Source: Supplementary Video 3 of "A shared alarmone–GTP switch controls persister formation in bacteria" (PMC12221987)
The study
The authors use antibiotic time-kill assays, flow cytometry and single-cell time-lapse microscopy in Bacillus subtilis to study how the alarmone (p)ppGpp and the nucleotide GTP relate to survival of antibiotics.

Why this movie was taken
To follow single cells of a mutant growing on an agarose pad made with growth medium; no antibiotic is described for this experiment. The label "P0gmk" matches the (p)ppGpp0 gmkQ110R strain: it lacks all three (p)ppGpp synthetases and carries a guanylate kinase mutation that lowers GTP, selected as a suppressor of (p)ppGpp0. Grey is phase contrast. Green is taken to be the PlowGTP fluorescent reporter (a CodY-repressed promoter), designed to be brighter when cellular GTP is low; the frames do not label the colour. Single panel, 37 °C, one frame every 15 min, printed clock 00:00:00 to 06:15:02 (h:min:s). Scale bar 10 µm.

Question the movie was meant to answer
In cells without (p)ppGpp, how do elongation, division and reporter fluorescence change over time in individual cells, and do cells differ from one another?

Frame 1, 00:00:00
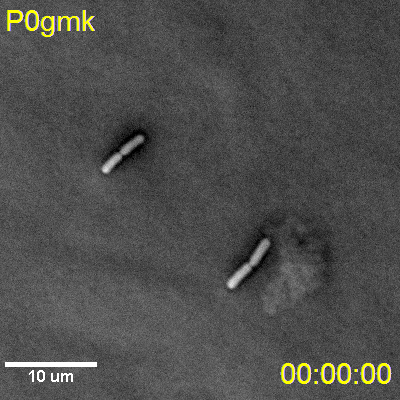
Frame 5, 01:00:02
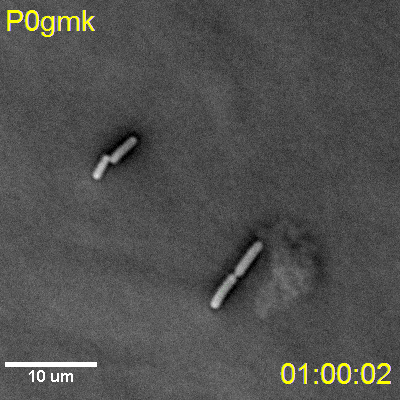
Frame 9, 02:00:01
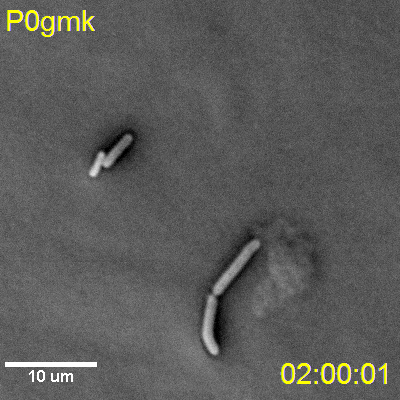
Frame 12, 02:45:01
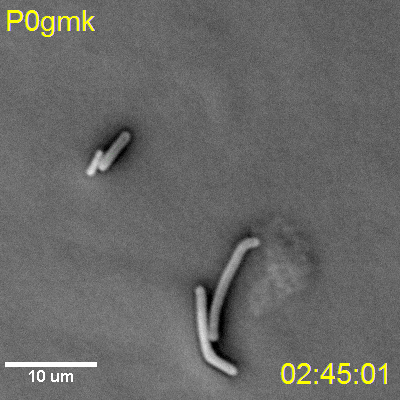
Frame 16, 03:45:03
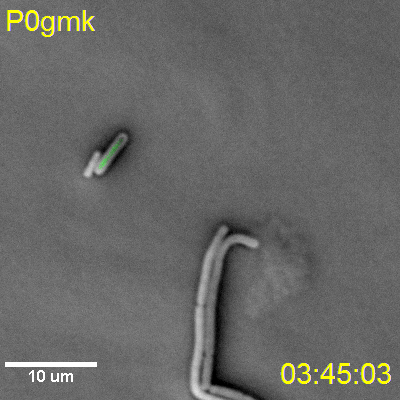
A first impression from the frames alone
One division leaves two non-proliferating sisters in opposite reporter states. Seen: the larger sister creeps from about 3 to 5.3 µm, becomes clearly PlowGTP-positive from 03:00 and then stops. The smaller sister stays under about 3 µm, dark and apparently intact for over six hours. Known: both lack (p)ppGpp, so the split cannot come from alarmone synthesis, and the gmk mutation is the same in both. Inference: a slow or arrested state exists without (p)ppGpp and does not map onto one GTP readout. The dark cell may be dead, unable to make protein, or arrested with CodY still repressing. Unequal inheritance of damage, ATP, ribosomes or the reporter itself at the last division could split them.

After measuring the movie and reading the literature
Two stalled sister cells, one glowing, one dark
In the one pair available, two neighbouring bacteria that both failed to multiply looked different, one slowly lighting up a low-GTP reporter and the other staying dark for six hours, but the display hides weaker signal and no test shows whether the dark one was alive, dying or dormant.

No test of viability, protein synthesis or regrowth exists in this movie, raw fluorescence is not available, and there is one pair. That limits everything below.

In that pair (1 of 1), the cells differ. They begin nearly equal, 2.9 and 2.5 µm. The larger elongates at about 0.004 per minute, half the rate of the growing pair, reaches 5.0 µm by 02:45 and levels off near 5.4 µm. Green is countable at 02:45 and clear at 03:00, as elongation fades. The smaller reaches 3.0 µm, never divides and shows no green in 26 of 26 frames. The division was not filmed, so sisterhood is inferred.

"Opposite reporter states" goes too far. The overlay is clipped: the growing lineage also reads zero in frames 1-3 and 8-20, a few pixels in frames 4-7, and only 3.5-10% of its pixels pass in four of the last five frames. Fig. 3e shows this pair, and the trace plotted in Fig. 3f reaches 500-600 units when the movie first turns green. If that trace is the larger sister, the floor lies near the paper's arrest threshold and the dark cell could hold any lower signal. Fig. 3g already contains slow cells of this mutant at intermediate levels.

What remains is a cell that did not multiply or light up and is not discussed in the text read. Its lengthening coincides with the pair hinging apart and with narrowing, so growth is unproven. It never becomes a ghost, but relative to the growing lineage its phase contrast falls from about 1.6 in frame 11 to 0.9 in frame 26, which speaks against calling it simply intact. I favour damage or failure to start growing, about 57%; living arrest with high GTP gets about 10%.

Arrest without (p)ppGpp is supported, but it is the paper's own claim for this video. That arrest does not map onto one GTP readout is not established by one pair. Unequal inheritance is untested. No other movie carries this strain; in wild type the 1 bright cell's neighbour stays dark and grows (by eye), so discordance between neighbours is ordinary and only the second non-growing cell is unusual. Divergent sister fates are described in E. coli.

Also against a clean reading: the plotted trace is flat after 135 min, whereas the filmed cell adds about 16%, and absolute lengths differ. The deciding test is raw GFP for the small cell, then a permeability dye and regrowth over many pairs.

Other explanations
1. Very slow or arrested cell with intermediate reporter under the floor, about 25%. For: clipped display; Fig. 3g shows this strain slow at about 0.002/min near GFP 330-400 and at zero from about 450 (read by eye). Against: some growing cells pass the floor in frames 22-26 and this cell does not; that is weak because it is thin, lies against its sister, and dense lineages add out-of-focus light.

2. Living, arrested, GTP high with CodY repressing, about 10%. For: no ghost in 6 h. Against: no viability evidence; relative contrast falls; the paper says, of its antibiotic-survival time-lapse, that only bright cells were non-growing beforehand.

3. Low GTP but unable to make GFP, about 5%. Not separable here from damage.

4. Focus or tilt hiding green, about 3%. For: apparent narrowing. Against: the touching sister is bright and both have phase edges.

Unequal inheritance of damage, ATP, ribosomes or reporter is an untested cause compatible with 1-3. Pole age is unknown because earlier divisions were not filmed.

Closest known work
Nearest: PMC12221987 (source, opened). Same cell pair in Fig. 3e; arrest without (p)ppGpp is its claim. Left as new: only the remark that the neighbour also failed to multiply and stayed below the display floor, 1 pair.

PMC6465370 (opened at passages): E. coli persisters filmed with ancestors and sisters; solitary formation, no obvious correlation of persister and sister fate, no pole-age preference, no single-cell correlation of (p)ppGpp with tolerance. Same: divergent sisters and a readout that does not predict fate. Differs: species, high (p)ppGpp, sisters described as regularly growing.

PMC11963536 (opened at passages): E. coli damage partitioning makes old-pole daughters likelier to arrest under stress or near stationary phase. Differs: large samples, known pole age, no GTP reporter.

PMC8406143 (opened at passages): persister and viable-but-nonculturable cells as depths of one dormancy programme. Differs: starved E. coli, no sister pairs.

PMC11722536 (preprint of the source, opened at passages): same claim and video.

Abstract openings only: PMC4738310 (persistence without ppGpp), PMC6117926 (GFP heterogeneity with CcpA/CodY).

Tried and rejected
Mask capsule fit: merged the cells, wrong lengths for the larger. Contour fit: failed in 9 of 26 frames for the larger cell and from frame 21 for the smaller; axial profiles used instead, with positions interpolated by hand in late frames. Near-end width of the smaller cell is unusable because it takes in the sister from frame 16. Rejected: zero green means no GFP (growing cells are also zero for most of the movie); early 0.3 µm gain proves life (coincides with hinging, and width falls); 'phase-intact' as proof of viability (relative contrast falls). Growing-pair area is not used after frame 9, when its cells overlap. Other movies were viewed for a matching pair; none has this genotype. My first draft said growing cells were exactly zero until frame 21 and that contrast simply tracked the lineage; both were too strong and are corrected here.

